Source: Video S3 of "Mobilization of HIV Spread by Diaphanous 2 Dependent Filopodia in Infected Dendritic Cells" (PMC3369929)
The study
The authors film live human dendritic cells (DCs, grown from blood monocytes with IL-4 and GM-CSF), infected or not with fluorescently tagged HIV, together with CD4 T cells, and study the thin membrane protrusions (filopodia) of the DCs and how virus passes to T cells.

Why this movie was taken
It is an uninfected control. DCs without virus were mixed with resting CD4 T cells from the same donor, at 1 DC to 3 T cells, and imaged from about 30 minutes after mixing; another movie shows uninfected DCs without T cells. Single panel, apparently transmitted light (DIC) only, in grey, with no fluorescent marker visible; one focal plane, 60x oil lens. The caption places a CD4 T cell on the left of the frame, engaged by the DC. Scale bar 10 µm. The stated duration is 1 minute; no clock is printed. The general methods give about 3 frames per second, which does not match 91 frames in 1 minute, so the exact frame interval is unsure.

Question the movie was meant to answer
What do the surface and protrusions of an uninfected DC look like, and how do they behave, when CD4 T cells are present?

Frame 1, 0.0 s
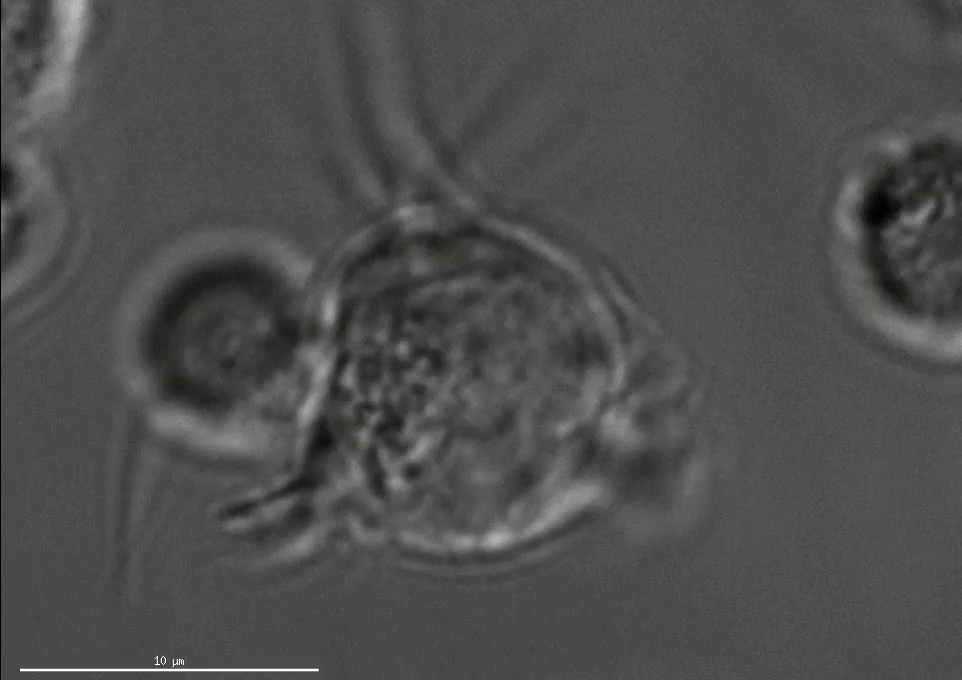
A monocyte-derived dendritic cell (DC), about 10-12 µm across, is holding a smaller, round CD4 T cell of about 6 µm against its side. DCs sample their surroundings and present peptides on MHC to T cells. In other studies, actin-driven veils, dendrites and filopodia extend their reach, while adhesion pairs such as ICAM-1 and LFA-1 strengthen contact, helped by DC actin that holds ICAM-1 in place (PMC8366227). Even without foreign antigen, DCs can hold resting T cells from the same donor, and HIV can exploit such contacts to spread. With no virus here, the movie tests how the DC surface behaves with a T cell alone.

The contact is already established: the two membranes lie together along a flattened face several micrometres long. The T cell remains round, with no obvious spreading, as expected of a resting cell. Next to that face the DC cytoplasm is packed with granules, probably endosomes, lysosomes and other organelles; one frame cannot show whether the contact drew them there. Short, blunt protrusions about 3 µm long project from the DC beside the T cell, several long processes leave another side, mostly out of focus, and a blurred, veil-like fold lies opposite the contact. A single thin filopodium about 6 µm long also hangs from the T cell's outer lower edge. It may be a DC process passing beneath the T cell or a T-cell protrusion; its root is hidden. Which of these move cannot yet be judged.

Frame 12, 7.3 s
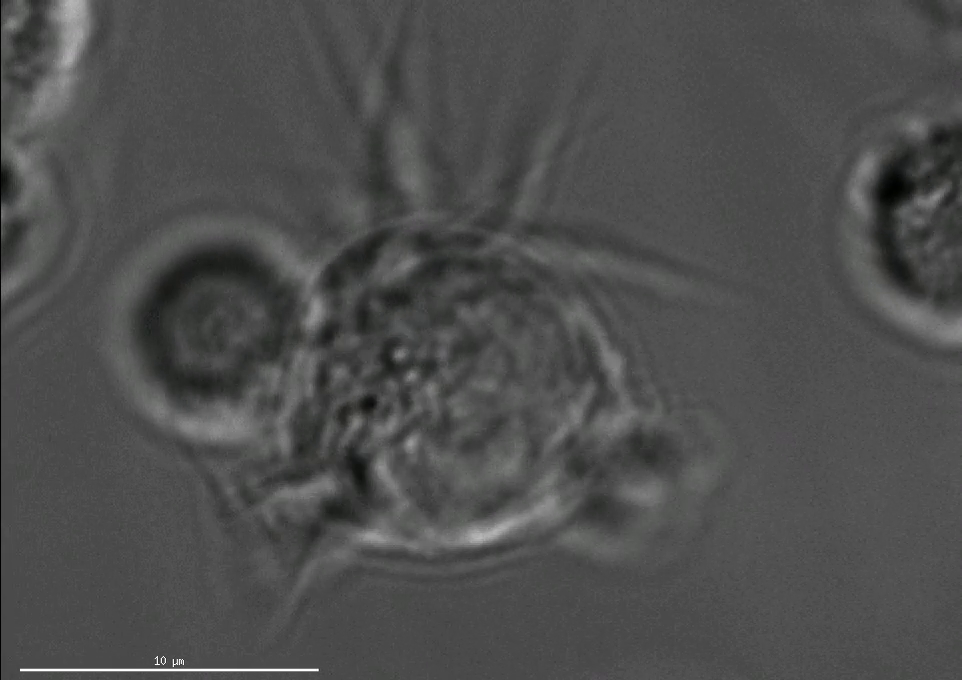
The DC is rearranging its surface within seconds while keeping hold of the T cell, so its protrusions are mobile without virus. The long processes sharpen into a fan of slender shafts, and another, about 7 µm long, lifts away from the adjacent flank, where it first lay along the DC's edge. In one other cell type filopodia lengthen by only about 0.05 µm per second (PMC5651867), some twenty times too slowly to build this one since the start if the stated clock is right, so existing filopodia or folded veils are probably pivoting, bending and entering the focal plane, with cortical flow or fluid movement beneath.

The thin filopodium at the T cell's outer lower edge swings toward the DC by about 2 s and is then seen spanning the gap from the T cell's underside to the tips of the blunt protrusions. It may bridge the two cells, though crossing in one plane does not prove touching. Those blunt protrusions splay into a ruffled sheet, and from about 6 s a thin process about 4 µm long angles away below them. The veil opposite also refolds. The T cell stays round and attached, shifting under half a micrometre, so adhesion persists while the surrounding membrane moves. Granules jostle beside the contact but do not clearly gather there, giving no evidence of polarised delivery.

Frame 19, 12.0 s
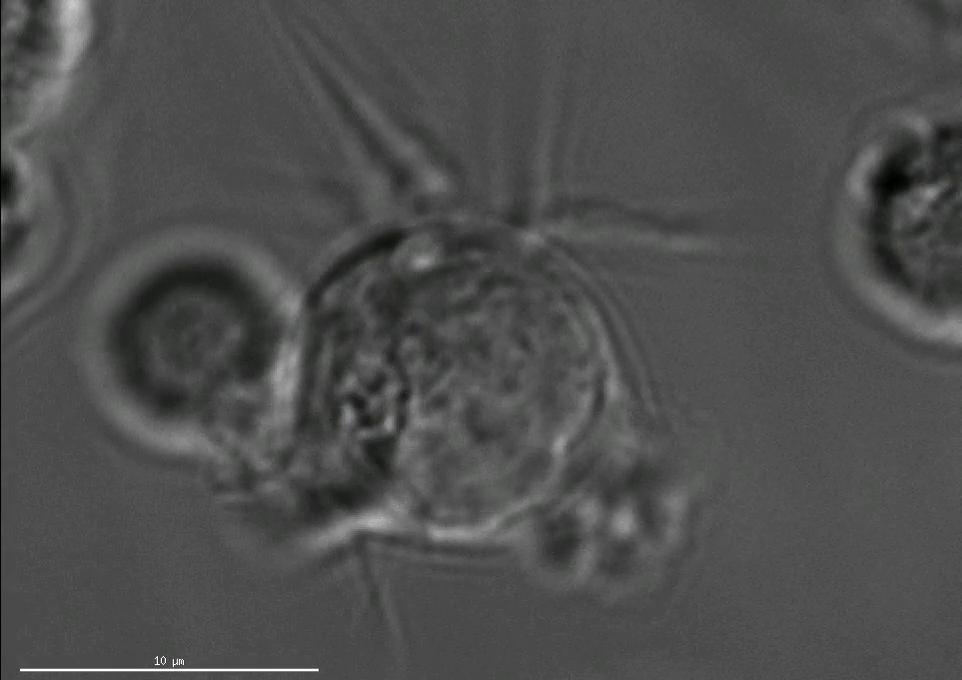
The DC keeps the T cell tethered while its long processes swing as stiff shafts pivoting near their bases. The bundle near the T cell tilts steadily toward it, from upright to about 40° over, and its neighbour straightens up. The thin process below the DC sweeps past vertical to the other side. They turn in the same sense but by different amounts, and the T cell barely turns around the DC, so simple rotation of the whole cell does not explain it. Cortical actin flow at their roots, perhaps with some rolling of the DC, is more likely.

The T cell shifts about 1 µm outward, mostly early, yet stays round and attached. The splayed sheet beneath it folds into a compact ruffle against its lower flank, probably an added point of adhesion. The opposite veil refolds into rounded lobes, either blebs or ruffle edges.

The scattered granules draw into a tight cluster between the contact side and a smoother region, probably the nucleus. Because they remain about 2 µm inside the DC edge, and a focus change could contribute, this is not evidence of delivery to the T cell.

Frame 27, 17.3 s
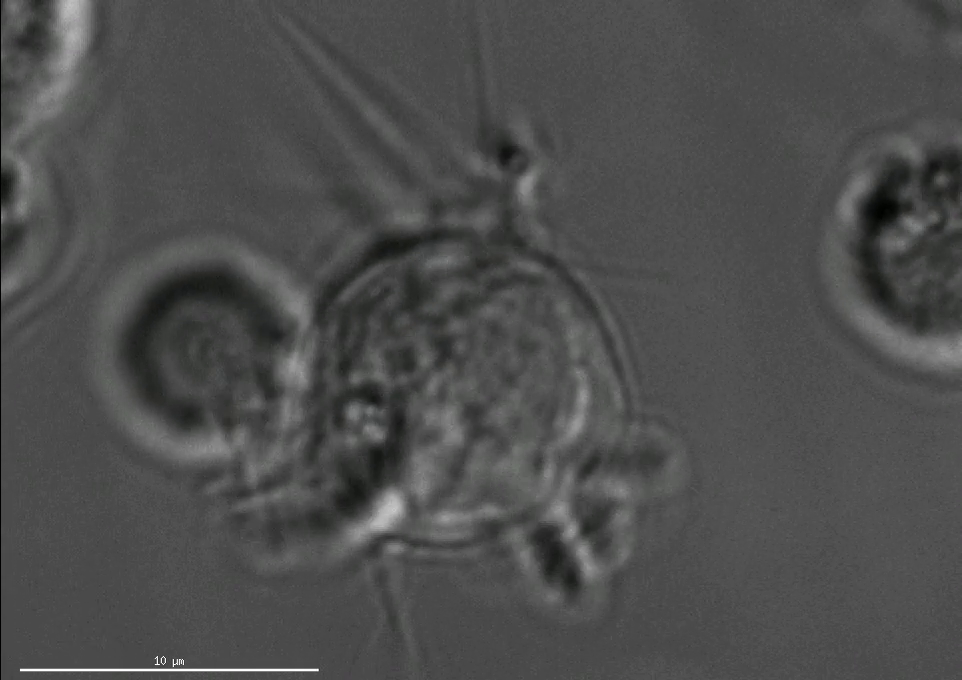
The DC folds one of its long processes back within about five seconds while keeping hold of the T cell. The process on the flank away from the T cell lies outward at first, then lifts, looks shorter from about 14 s, and ends as an upright stub with a dense tip. It probably tips along the viewing axis, or buckles; rapid actin-driven retraction is possible but would have to be fast. So "stiff shafts" was too simple, at least for this one. The upright neighbour and the bundle near the T cell also lean further toward the T cell, while the process below hardly changes angle, which again favours local cortical movement at the roots over rolling alone.

Ruffled membrane now overlaps more of the T cell's lower, DC-facing side, with short spikes beneath it. This may broaden adhesion, though overlap does not prove touching. Opposite, the lobes separate into distinct rounded fingers, and another emerges. The T cell stays round, and the granule cluster compacts without nearing the contact.

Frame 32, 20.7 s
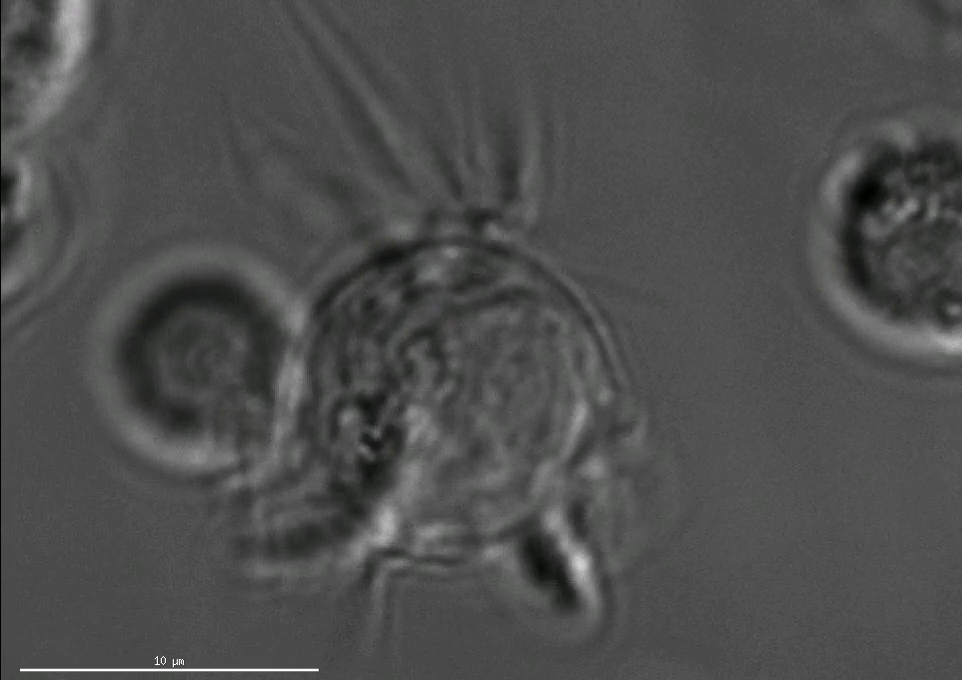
The DC brings its folded process back into view as a fan, so true retraction is now less likely. The dense-tipped stub sinks toward the cell edge until about 19.3 s, then several upright processes, at least 4 µm long, appear at its root by 20 s. Growth from nothing that fast is improbable; a bundle or pleated veil that had tipped along the viewing axis has probably swung back and splayed.

The process below reverses its earlier swing, passing vertical toward the T-cell side with a kink at its base, while the bundle near the T cell hardly changes angle. This again favours local bending and cortical movement over whole-cell rolling. Opposite, all but one of the fingers fade into a faint veil, suggesting they were partly its folds.

The T cell stays round and attached, although the ruffle now covers less of its lower side, so that overlap was not a lasting gain in contact. The granules rearrange beside the sharper outline of the probable nucleus, without approaching the contact.

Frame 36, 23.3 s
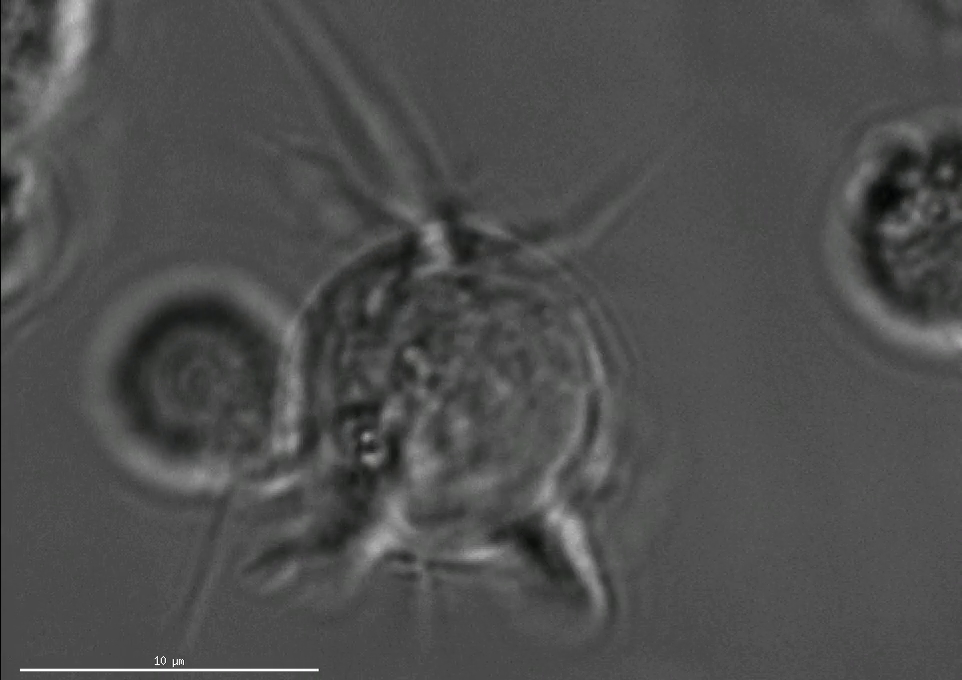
The DC now spreads its long processes in opposite directions, so neighbouring ones are not simply carried by one rotation. Part of the recently returned fan sweeps steadily away from the T cell, from upright to about 45° over by 22.7 s, while the bundle near the T cell keeps its lean and resolves into separate shafts. Their roots probably move on different patches of actin cortex, although shafts passing through focus could exaggerate the split.

A straight, thin process about 5 µm long becomes visible beneath the T cell within 0.7 s, too fast for likely new growth. It probably swung into focus, and belongs either to the DC's ruffle or, less likely, to the T cell.

The ruffle thins to a short rim against the T cell's lower flank, and the main contact face, about 4 µm long, looks straighter. The T cell slides under 1 µm along the DC but stays round and held. Opposite, the veil fades and the finger narrows into a curved process. The granules remain about 2 µm from the contact.

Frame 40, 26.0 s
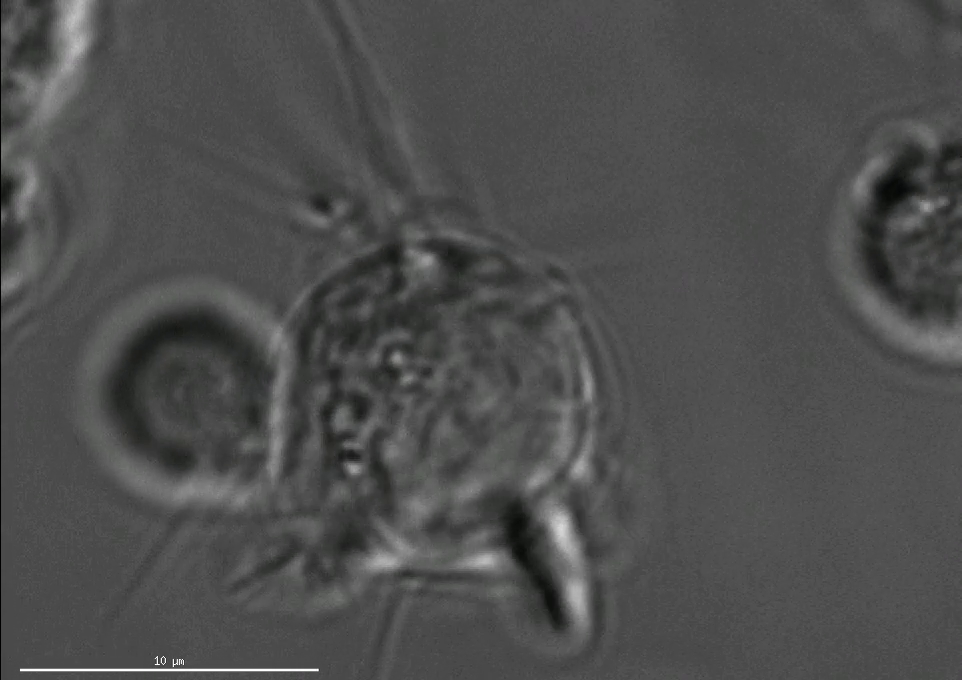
The DC now turns most of its protrusions in one sense while its body hardly rotates, so the opposite motions I noted at 23.3 s were brief. The bundle near the T cell swings back toward upright, the fan shaft opposite tips outward and fades, and the processes below lean further to the T-cell side. The DC body, its granules and the T cell instead each shift by only about half a micrometre. The T cell's path differs slightly: it slides about 0.3 µm further along the DC toward its lower end, extending the slide of the last few seconds. The protrusion swings point to movement of the cortex or process roots rather than rigid turning of the pair in this plane.

The thin process beneath the T cell pivots by about 20°, as if rooted near the contact, which makes DC origin more plausible but not certain. A neighbouring process collapses into a dense knob, probably a folded tip. Opposite, the curved finger straightens and thickens into a blunt spike.

The ruffle's rim against the T cell fades, yet the main contact holds. More vesicles become distinct, perhaps through a small focus change, but none approach the contact.

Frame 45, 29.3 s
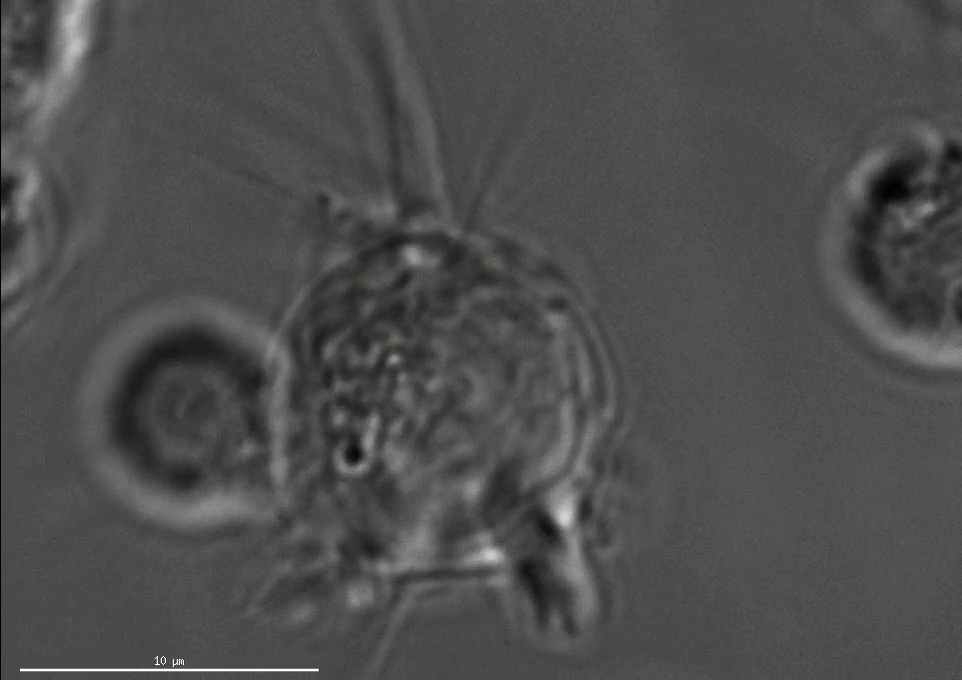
The DC shifts the roots of some of its long processes across its surface, a more direct sign that the cortex moves over a steadier interior. The bundle near the T cell swings almost upright, and its two main shafts spread at the base: the root of the shaft farther from the T cell slides about 0.8 µm away from the contact, while its partner's root and the cytoplasm beneath stay nearly still. On the opposite flank a thin shaft appears by 27.3 s, too abruptly for likely growth, then rights itself as its root moves about 1 µm toward the bundle. Such unequal, converging movements fit local cortical flow, perhaps with actomyosin contraction, better than one rigid turn; tilting in depth may contribute.

The process beneath the T cell swings flatter and fades, probably out of focus. Opposite, the blunt spike broadens into several ridges, so it was more likely a pleated veil than a solid process.

The T cell slides about 0.6 µm along the DC, still round and held. A vesicle about 1 µm wide sharpens among the granules from 28.7 s, by fusion or, more simply, by entering focus; it stays over 2 µm from the contact.

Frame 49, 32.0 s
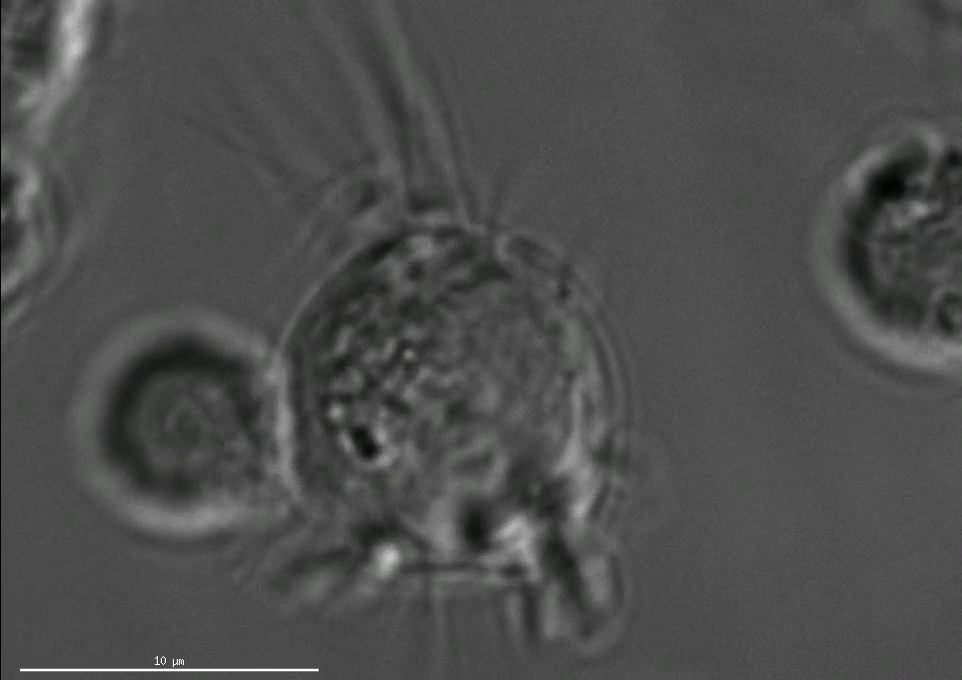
The T cell has now slid about 2 µm along the DC since the start, nearly all of it since about 15 s, without letting go. It adds about 0.35 µm in this interval and remains round behind a sharper contact line. A contact that moves along the DC yet persists probably means that bonds break and re-form, or that the anchoring membrane is itself carried by cortical flow.

The DC turns its processes by unequal amounts while its interior stays steady, so local movement at the roots still fits better than rigid rotation. The process below goes from leaning toward the T-cell side to vertical by 30.7 s, then holds there; it blurs midway, so a different shaft entering focus is possible. The bundle near the T cell tips back a little in the same rotational sense, while the far shaft shrinks to a faint stub. The DC body and granules shift under 0.5 µm away from the T cell, so small root shifts here do not by themselves show cortical flow.

Opposite, the ridged veil separates into a slender spike and a thin-rimmed loop, with a dark fold reaching across the body edge, which supports pleated membrane. The large vesicle dims, then reappears elongated and two-lobed: probably neighbouring vesicles or refocusing, with no advance toward the contact.

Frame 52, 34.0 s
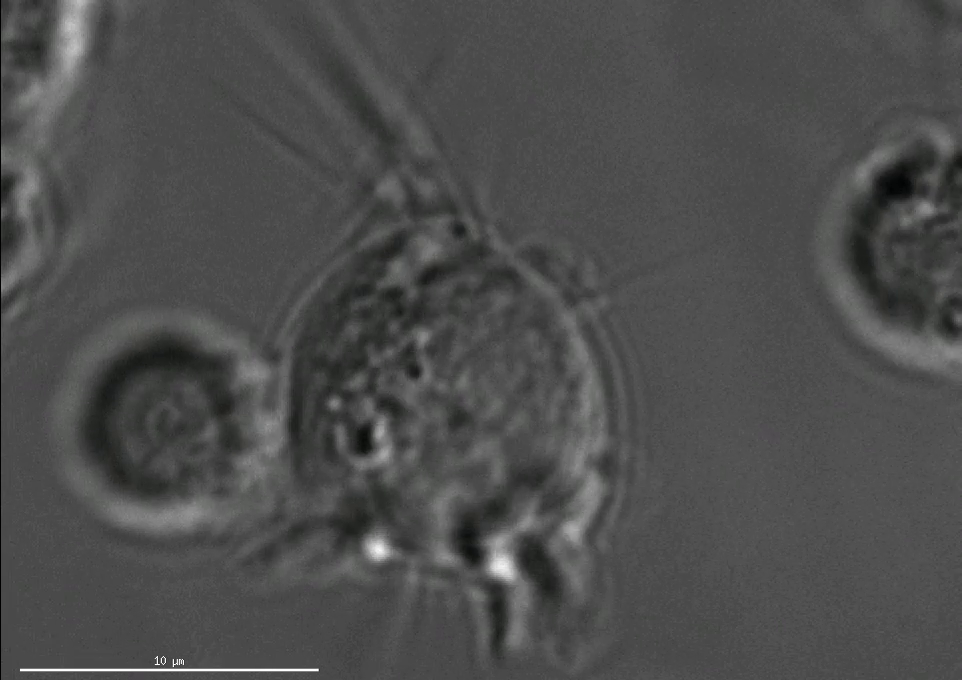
The DC keeps hold of the T cell, but the T-cell body slips about 0.6 µm outward while the DC's facing edge stays put. The sharp contact line broadens into a textured zone between them, mostly by 33.3 s. T-cell membrane or cytoplasm may be stretching there, still anchored by adhesions; a tilt of the pair in depth would look similar. It is not a clear detachment.

The bundle near the T cell leans about 15° further toward it, while the processes below also swing toward the T-cell side. These are opposite rotational senses, so local root movement again fits better than rolling. A thin filopodium about 4 µm long appears on the far flank by 33.3 s and then tips upward, more likely swinging into focus than growing. The lower loop fades and its neighbouring membrane compacts into a refractile knob, as expected of a refolding veil.

The two-lobed vesicle becomes a dark core with a bright rim, and a second dark vesicle appears; refocusing is likely. Neither approaches the contact.

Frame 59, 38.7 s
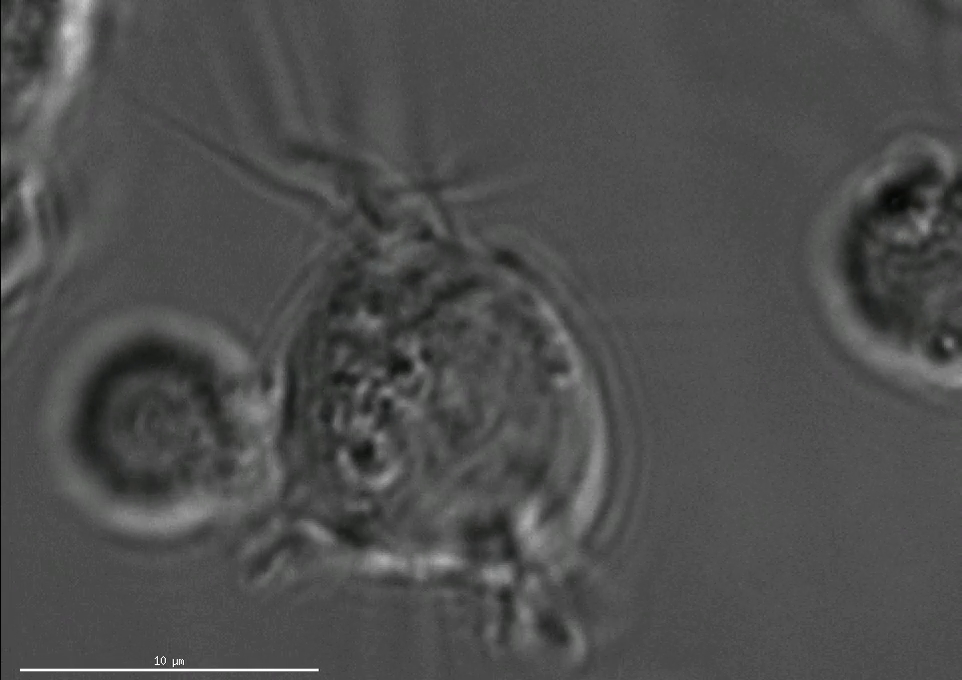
The DC draws the roots of its long processes together into a narrow apex, then splays the shafts outward, as local cortical contraction would do. One thin shaft sweeps away from the T cell, becoming nearly horizontal by 38.7 s. On the T-cell side, a process about 8 µm long sharpens while the neighbouring bundle develops a kink: its base lies flat but its distal shafts swing upright. The DC interior meanwhile turns by about 6-8° in the opposite rotational sense, with granules moving down along the contact. Bending shafts that turn against the interior argue further against rigid processes carried by whole-cell rolling.

The far-flank filopodium tips down and fades by 38 s, probably leaving focus. The dense knobs below spread into a straighter edge, while the ruffle beside the T cell compacts into a blunt stub, consistent with refolding membrane.

The T cell edges about 0.3 µm further outward, yet the textured bridge persists, favouring anchored, stretched membrane over detachment. The large vesicle shifts about 0.7 µm along the contact side, not toward it, as the turning interior would carry it. More granules and folds over the probable nucleus resolve, perhaps partly through refocusing.

